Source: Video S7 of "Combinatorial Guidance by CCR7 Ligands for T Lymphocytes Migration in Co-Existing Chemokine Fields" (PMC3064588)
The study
The authors put activated human peripheral blood T cells in a fibronectin-coated Y-shaped microfluidic channel, set up single or superimposed fields of the chemokines CCL19 and CCL21, which share the receptor CCR7, and track how the cells move. They compare the tracks with a mathematical model.

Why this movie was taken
It tests a 5 nM CCL19 gradient on top of a uniform 250 nM CCL21 background, a level above the physiological one (the authors use 100 nM as physiological). Single panel, greyscale time-lapse with no fluorescent marker described for the cells; 6 frames per min, printed clock 0 to 38 min, scale bar 100 µm. The green wedge at right shows the CCL19 gradient, wide (high) end at the bottom; the red bar at left is the uniform CCL21; the arrow shows flow from right to left. The movie ends with cell tracks on black, colour-coded by the authors: red for away from the gradient, green for towards it.

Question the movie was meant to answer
How do T cells move relative to the CCL19 gradient when the CCL21 background is this high, and is there any preferred direction?

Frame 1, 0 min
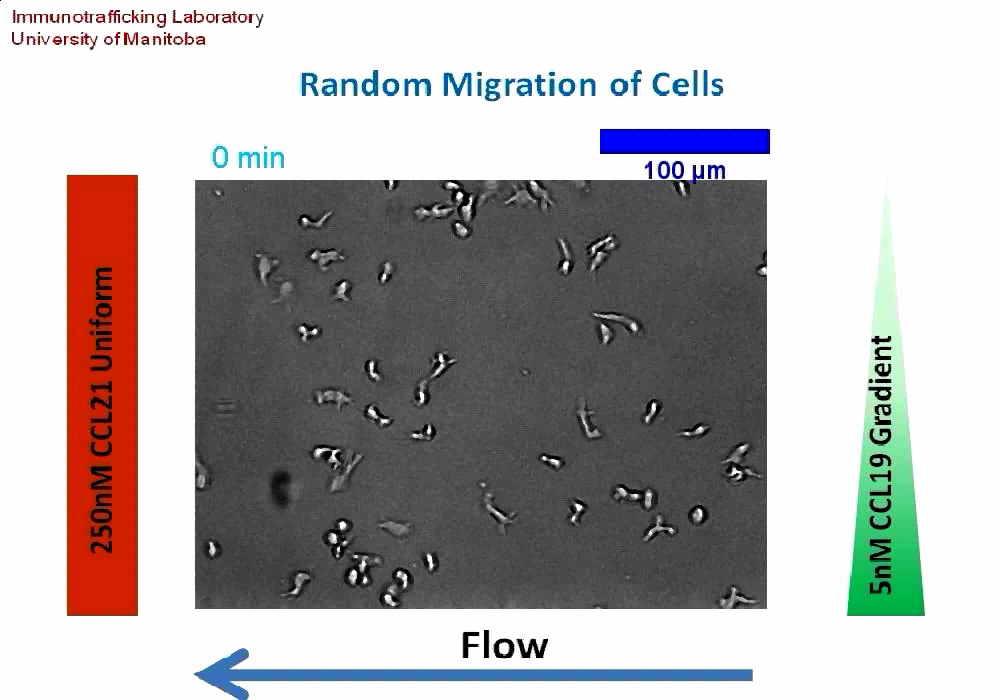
These activated human T cells crawl on fibronectin, which they probably grip through β1 integrins such as α4β1 and α5β1. In migrating T cells generally, actin polymerization pushes out a leading edge while myosin contraction pulls in the rear, or uropod. CCR7, a Gi-coupled receptor, can bias where that front forms by reporting which side of the cell has more bound ligand. Here it receives two inputs: a CCL19 gradient running across the flow, and uniform CCL21, which carries no direction. The two ligands bind CCR7 with similar affinity (PMC8836243), so 250 nM CCL21 probably occupies most receptors and leaves little contrast for 5 nM CCL19 to create. In T cells CCL21 internalizes little CCR7, whereas CCL19 internalizes it quickly (PMC13590099), so competition is a likelier problem than receptor loss. The gradient is also weak by itself: the study's movie of 5 nM CCL19 without CCL21 is labelled random migration. The experiment asks whether the cells can read that gradient here, toward or away, or only wander.

At 0 min many cells are already polarized and attached: some are stretched with a narrow tail, several extend two or three competing protrusions, and others are compact, bright and probably less spread. Their long axes point in many directions, with no common alignment to the gradient or the flow, and cells sit at both its low and high ends. The machinery for movement looks engaged, but one frame cannot show speed or direction; the "random" title is the authors' conclusion.

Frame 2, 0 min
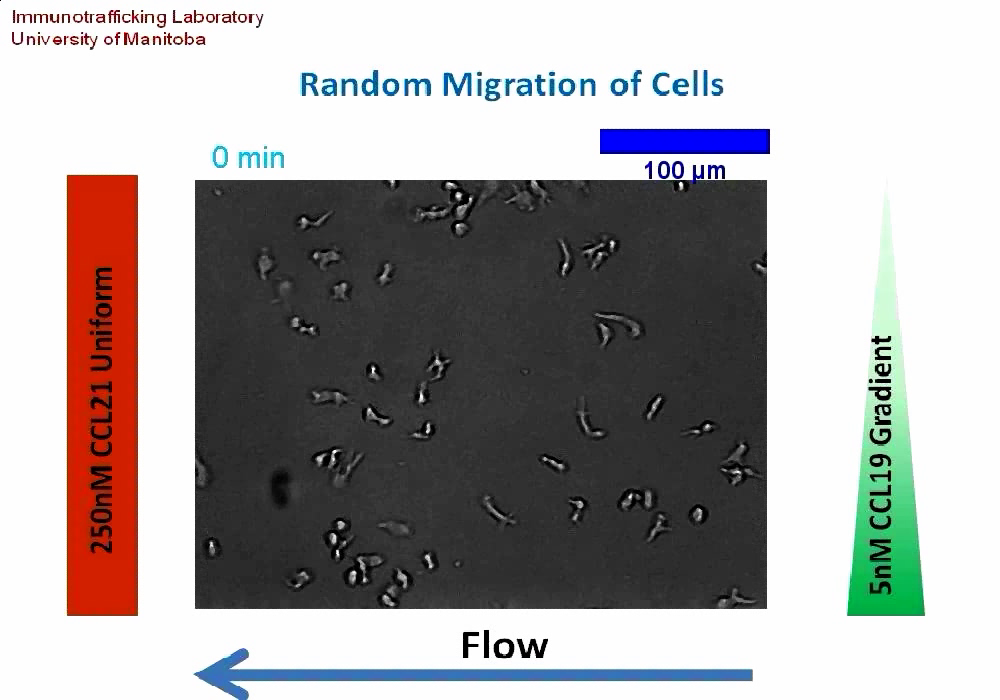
Over about 10 s the T cells remodel their shape in place, showing that the adhesion and cytoskeletal machinery is active before much net travel. A long cell in the high-CCL19 half loses the thin, beaded thread behind its body, so its rear end shortens by several micrometres while the opposite end barely advances. Myosin-driven contraction and release of rear integrin bonds probably explain this. An L-shaped cell lengthens its foot upstream against the flow, and a lobed cell nearer the low-CCL19 side stretches and shifts by a few micrometres. A cell near the centre spreads into several branches, as if competing actin-rich fronts have not yet resolved.

These changes share no direction along the gradient, and the cells do not drift together downstream, so flow is not simply carrying them. That fits weak directional input through CCR7, but the interval is too short to separate it from normal protrusion turnover. The field-wide dimming is optical, so it does not indicate spreading.

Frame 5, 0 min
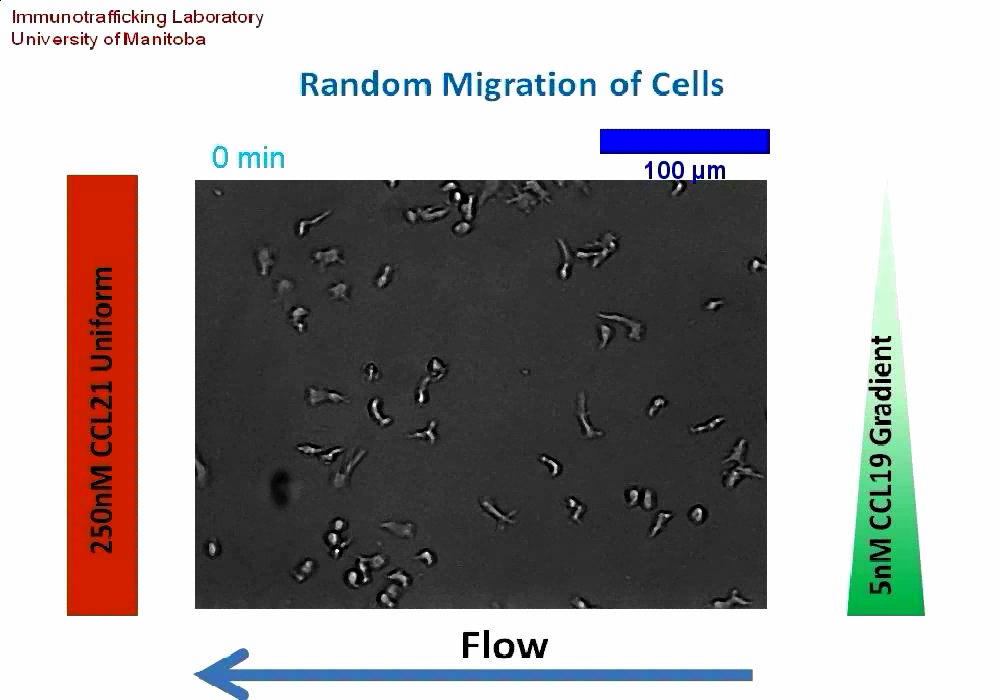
Over about 30 s, the T cells keep turning over their protrusions faster than they travel, mostly exploring rather than committing to a front. The branched cell near the centre draws in its arms and rounds up, while a compact cell just below it becomes three-pronged. The L-shaped cell shortens the foot it had pushed upstream, so that extension was only a transient probe. Local bursts of actin assembly competing with cortical myosin tension probably drive this cycling.

Some cells do polarize, but along different axes. One low-CCL19 cell gathers its body toward the high-CCL19 end, leaving a thin tail behind, whereas a lobed cell in the high-CCL19 half stretches along the flow axis. One body shift toward CCL19 cannot establish chemotaxis, and the mixed outcomes still fit little usable CCR7 contrast.

A cell newly present in the upstream, low-CCL19 area appeared too abruptly to have crawled there; flow probably delivered it, so it says nothing about guidance.

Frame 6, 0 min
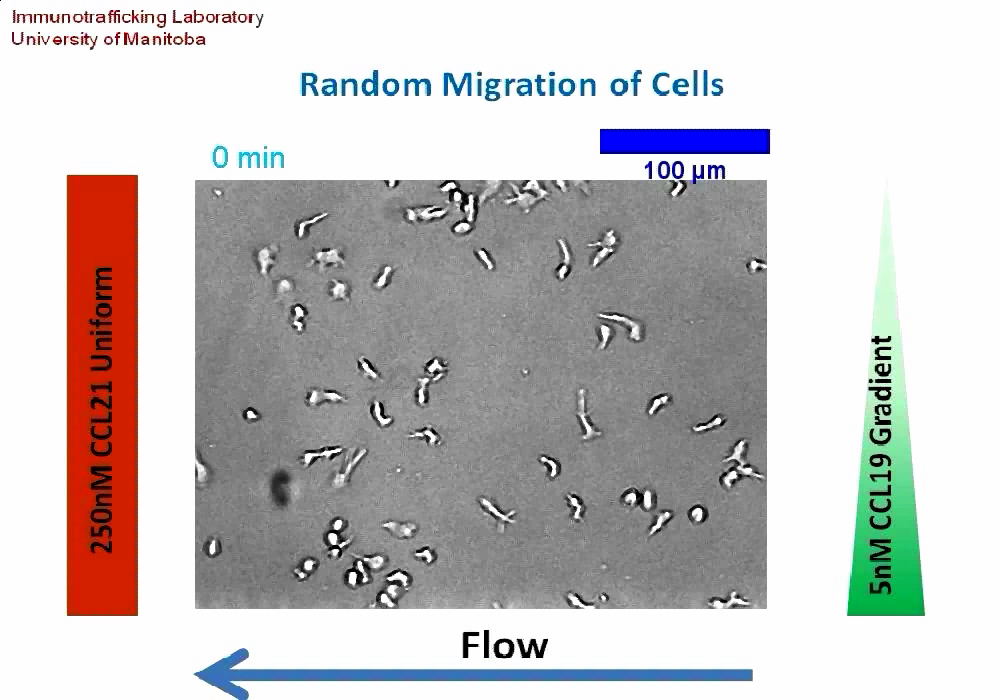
The attached T cells are still sorting out their fronts and hardly travel, but some now simplify into a single axis. Left of centre, a small compact cell stretches into a short diagonal rod. The three-pronged cell below it loses its low-CCL19-facing prong and gathers into a bent body with one thin downstream tail. In the upstream, low-CCL19 cluster, a long side arm shortens. Probably one Rac-driven actin front outcompetes the others while RhoA-myosin tension retracts the losers. The new axes do not agree, so CCR7 shows no visible hold over which front wins.

Two other cells, a rod in the low-CCL19 half and a small compact cell far downstream, appear in previously empty areas, too abruptly to have crawled there. A small cell in the upstream, low-CCL19 area, possibly the recent arrival, has meanwhile vanished. Flow is probably moving weakly attached cells, so these jumps should be kept apart from crawling. The general brightening is optical.

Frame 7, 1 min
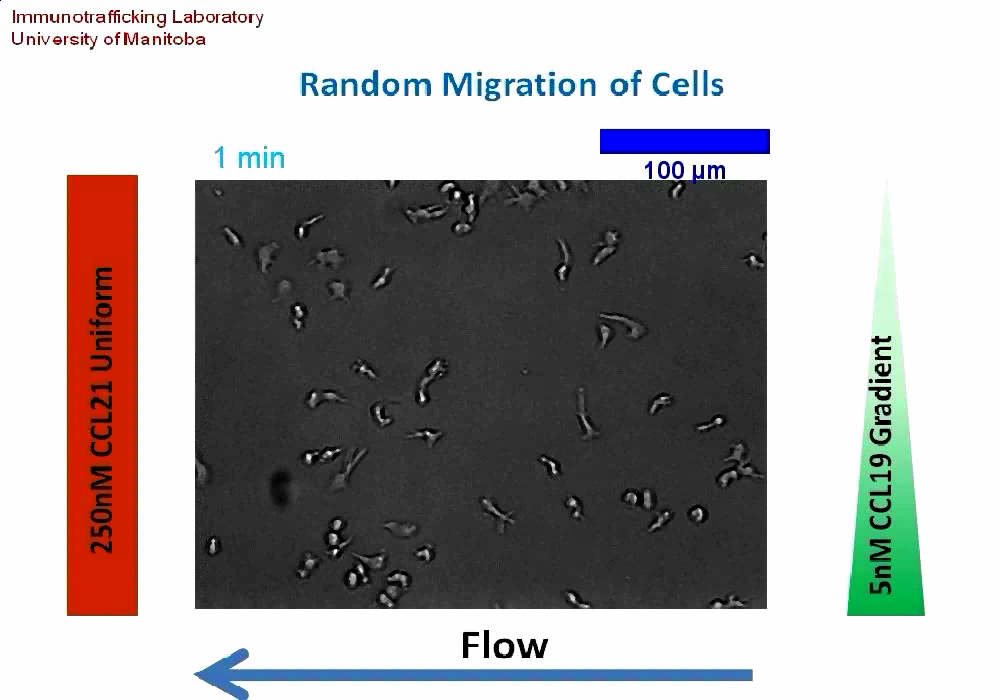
The crawling T cells are still reshaping around nearly fixed positions, and no shared bias along the CCL19 gradient has appeared. The bent cell left of centre keeps its thin downstream tail but pushes out a short new prong toward high CCL19, so its earlier simplification did not last. A small rod above it narrows at its upstream, high-CCL19-facing end, while a compact cell in the low-CCL19 half grows a thin process toward low CCL19. In the upstream, low-CCL19 pair, the side arm is now gone. A long cell in the downstream, high-CCL19 half draws into two compact lobes, probably by cortical contraction, although two touching cells could look the same. Fronts and tails probably keep being reset by local actin-myosin competition.

Both recent arrivals have left their spots, and a similar rod appears about 150 µm downstream of the first. Flow probably carried it there, which supports keeping such jumps out of any reading of chemotaxis.

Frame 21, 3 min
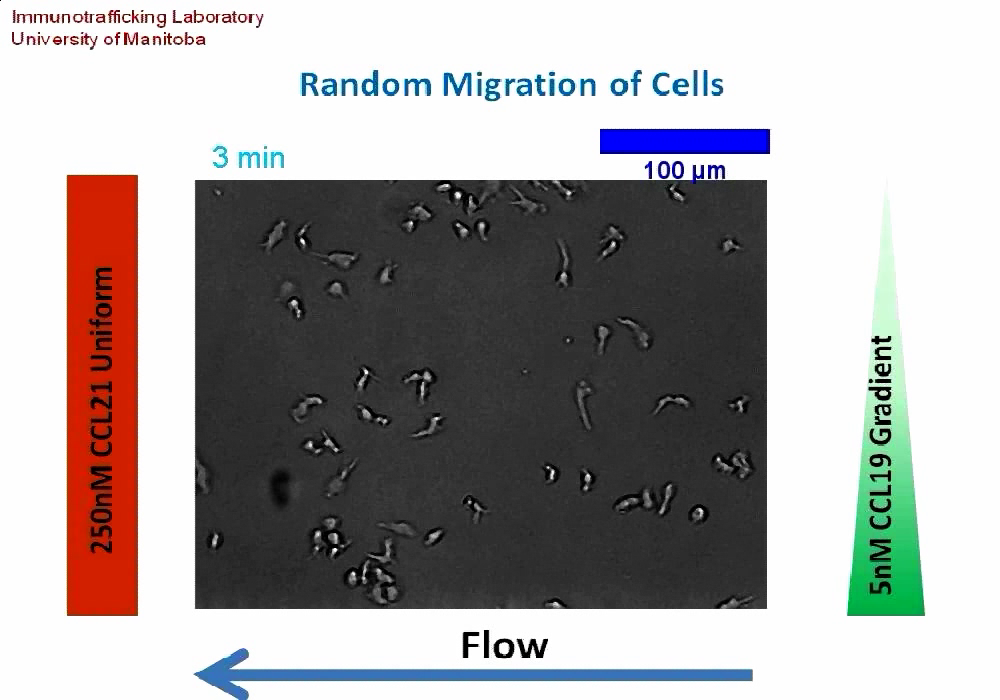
Some T cells have now turned protrusion into real travel, and front-rear polarity has become more productive. The clearest case is a compact cell in the upstream, high-CCL19 half, which crawls about 15-20 µm in two minutes, upstream and toward low CCL19. Its steady progress against the flow points to active traction, probably actin pushing through integrin bonds. A spread low-CCL19 cell instead moves upstream, drawing out a thin downstream tail.

The forked cell near the centre gathers its body at its downstream end and shortens its forked rear. Another long cell loses its broad foot toward high CCL19 and widens at the opposite end, so polarity can probably reverse.

Several of the clearest moves lead away from CCL19, but their flow-axis components disagree and too few cells have moved far to show a bias.

The earlier two-lobed cell now looks like two touching cells, since a gap opened between the bodies.

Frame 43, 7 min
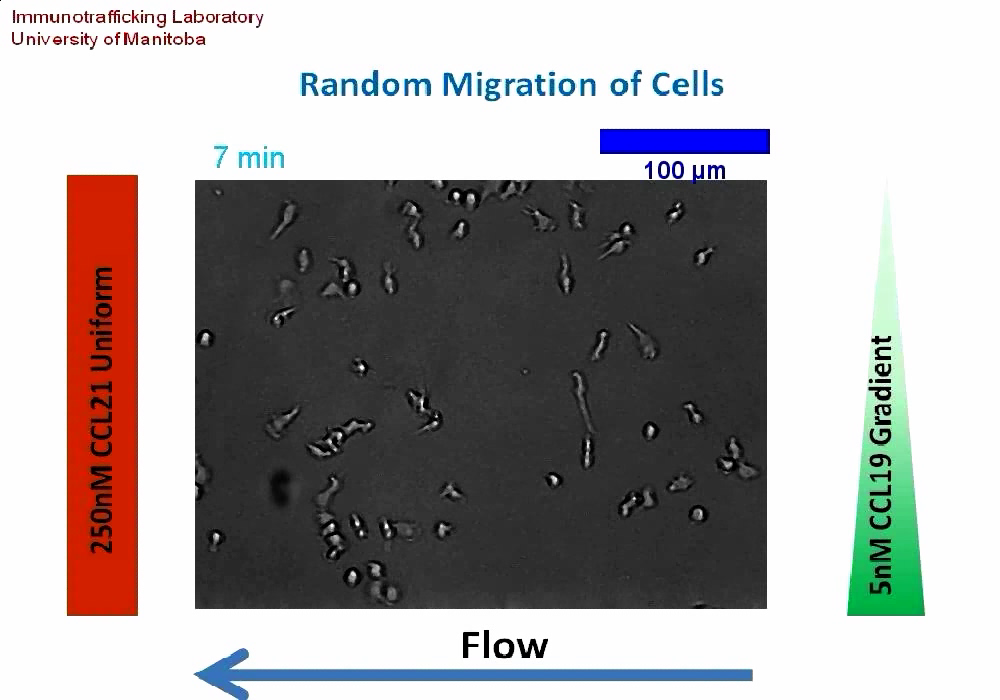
Several T cells now travel persistently, but in opposing directions across the CCL19 gradient. A compact cell in the high-CCL19 half stretches into a rod and crawls about 15 µm toward low CCL19, nearly meeting the tail of a long neighbour. A three-pronged cell near the centre draws in its arms and advances about 10 µm toward high CCL19 until it touches another cell, and a small cell in the downstream, low-CCL19 area glides a similar distance the same way. These moves offset the lean away from CCL19 suggested earlier.

At roughly 3-4 µm/min net, each mover keeps one front for minutes, probably through Rac-actin feedback at the front and myosin contraction at the rear. Polarity is therefore working. What seems missing is a shared compass, as expected if CCL21 leaves little CCR7 contrast.

Several cells at the high-CCL19 end spread out from a crowded cluster, so their moves toward low CCL19 may reflect crowding or contact rather than repulsion.

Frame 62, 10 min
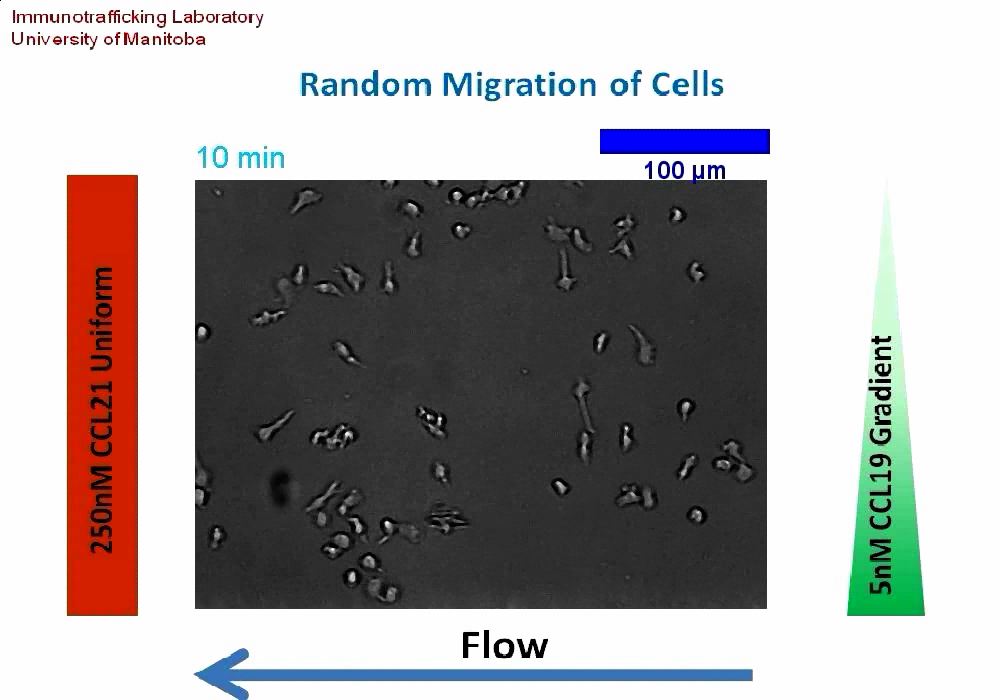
The T cells keep crawling steadily, but they still disagree about direction. At the downstream, low-CCL19 edge, a broad-fronted cell with a narrow tail travels about 15 µm upstream and farther from CCL19, so it pulls actively against the flow. Two neighbours in the upstream, low-CCL19 area move about as far the opposite way, toward high CCL19. Near mid-gradient, an isolated compact cell stretches, forms a tail and advances about 10 µm toward low CCL19. Crowding, which I raised earlier, cannot explain that move. Two high-CCL19 cells go the same way.

Polarity thus persists for minutes without a common axis, as expected if CCR7 sees little usable contrast. Two long cells hardly travel. The central one spreads broadly at its low-CCL19 end while a thin process stays fixed toward high CCL19, where the rod seen earlier has come to touch it. The other, in the low-CCL19 half, keeps its body at its high-CCL19 end and a straight thin tail behind, probably because the tail adhesions do not release. Two neighbours crawl up to that tail's tip. Touching cells near the centre bunch up, so contact probably also shapes motion.

A compact upstream cell slips about 13 µm downstream within half a minute, then stops and lengthens, suggesting flow-driven sliding and re-adhesion.

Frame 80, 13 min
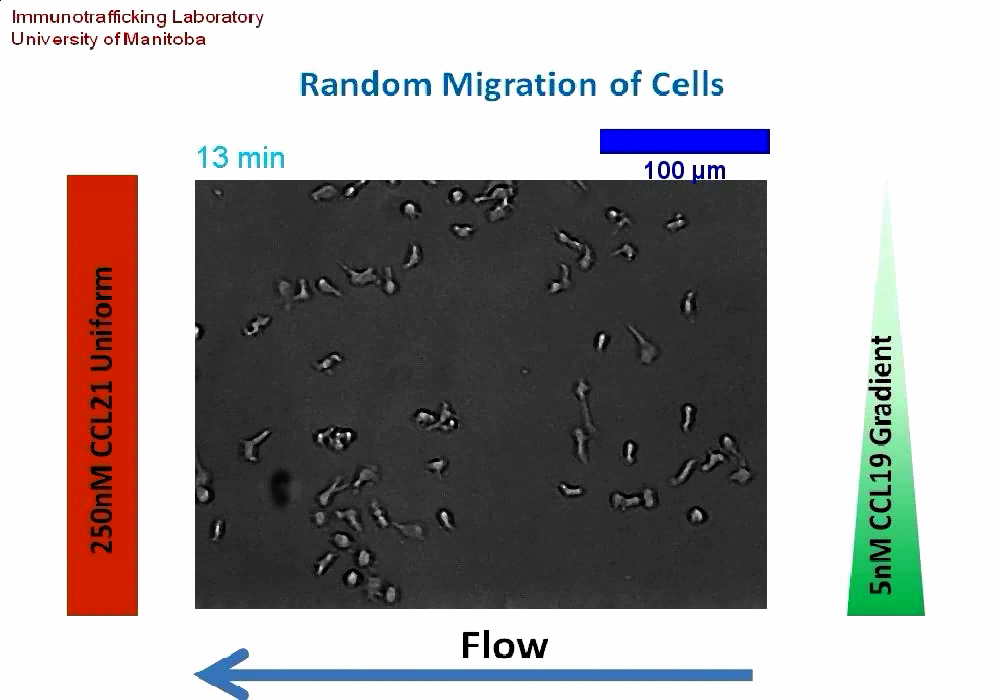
The T cells still hold a front for minutes, but individual cells now turn or reset their axis, which suggests that local cytoskeletal competition sets their headings. The isolated mid-gradient cell I cited as moving toward low CCL19 bends and hooks its rear, then travels about 12 µm downstream and slightly toward high CCL19. The long-tailed cell in the low-CCL19 half draws its tail in by about 10 µm and swings its body downstream into an L. Myosin tension has probably pulled the tail's tip off the fibronectin. The long central cell stays stretched.

The fastest clear mover, near the upstream edge, elongates and covers about 20 µm toward high CCL19. A tailed downstream cell also goes that way, whereas a low-CCL19 cell crawls about 10 µm upstream. The sample now leans toward CCL19, after leaning away earlier. A lean that flips between intervals is what a few randomly walking cells would give, though weak chemotaxis cannot be excluded.

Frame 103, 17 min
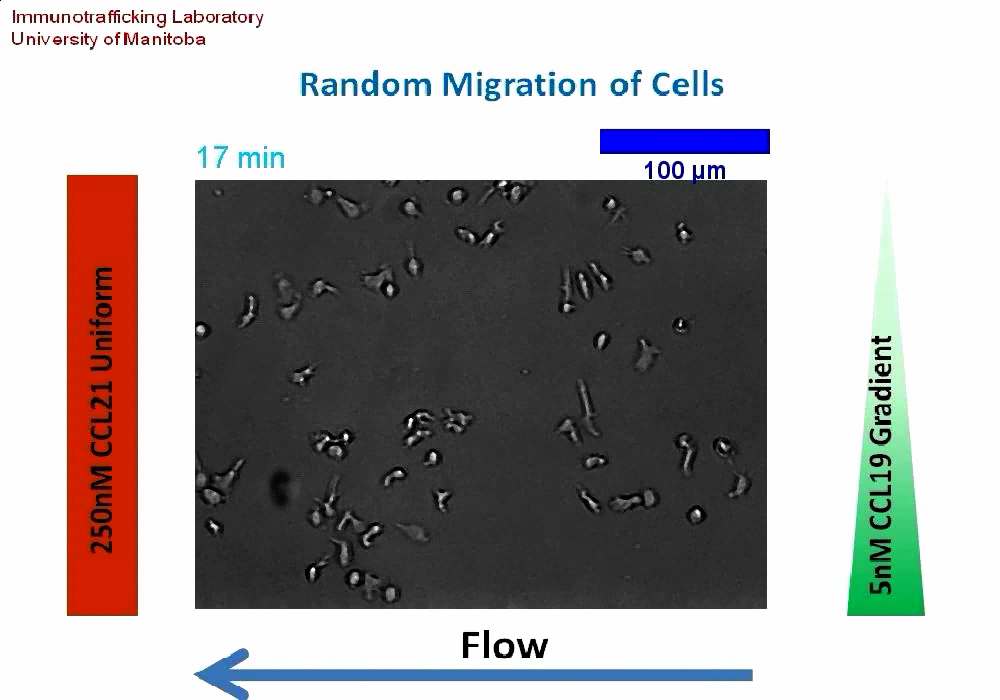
The T cells are now crawling at full speed, still without an agreed direction. The fastest leaves the crowded downstream, high-CCL19 cluster and covers about 40 µm, roughly 10 µm/min, upstream and away from CCL19 until it reaches the central group. A second follows a similar path for about 25 µm. Such sustained travel against the flow needs active traction, probably from a stable actin front. Their shared start could reflect crowding or following, so it is weak evidence for repulsion.

Other cells contradict that heading. The mid-gradient cell that turned earlier keeps going downstream and slightly toward CCL19, about 16 µm. Two neighbours in the upstream, high-CCL19 half pass in opposite flow directions, both gaining slightly on CCL19. Three low-CCL19 cells end up side by side along the gradient, all advancing toward high CCL19: one covers about 25 µm and the other two 10-15 µm, one of them drawing out a long tail again.

The rod that had touched the long central cell bends and pulls about 10 µm clear of it, downstream and toward low CCL19. The long cell does not follow, so their contact was loose and its own adhesions hold it in place.

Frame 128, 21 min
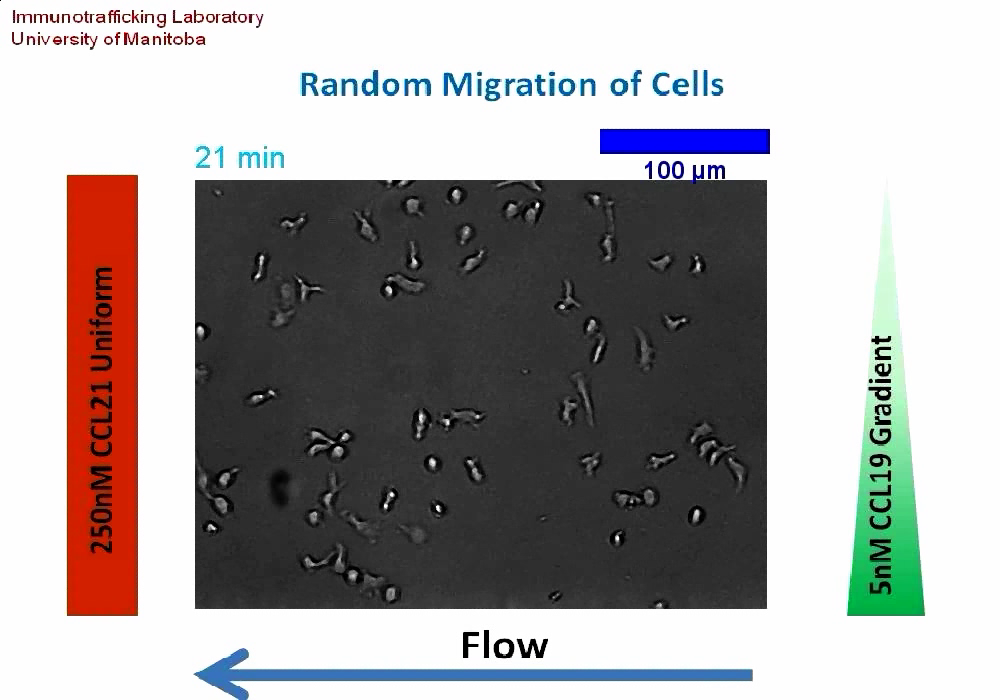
The T cells remain highly motile, and neighbours meeting nearly the same CCL19 concentration now choose opposite headings. The three upstream, low-CCL19 cells that had lined up along the gradient split: one stays and forks, one crawls about 24 µm toward high CCL19, and one about 18 µm toward low CCL19. Their shared alignment therefore did not mean a shared polarity.

The high-CCL19 half is just as divided. Two downstream cells travel about 23 and 34 µm away from CCL19, one reaching the central group, while an upstream cell goes about 28 µm toward it. A cell from that group threads past a compact neighbour and covers nearly 40 µm, mainly against the flow, so it must generate traction. The mid-gradient cell still heads downstream and slightly toward CCL19, showing that a front can persist for many minutes.

This strengthens the case for intact motility with little usable CCR7 directional signal. The long, anchored cell barely moves, probably because its adhesions fail to release.

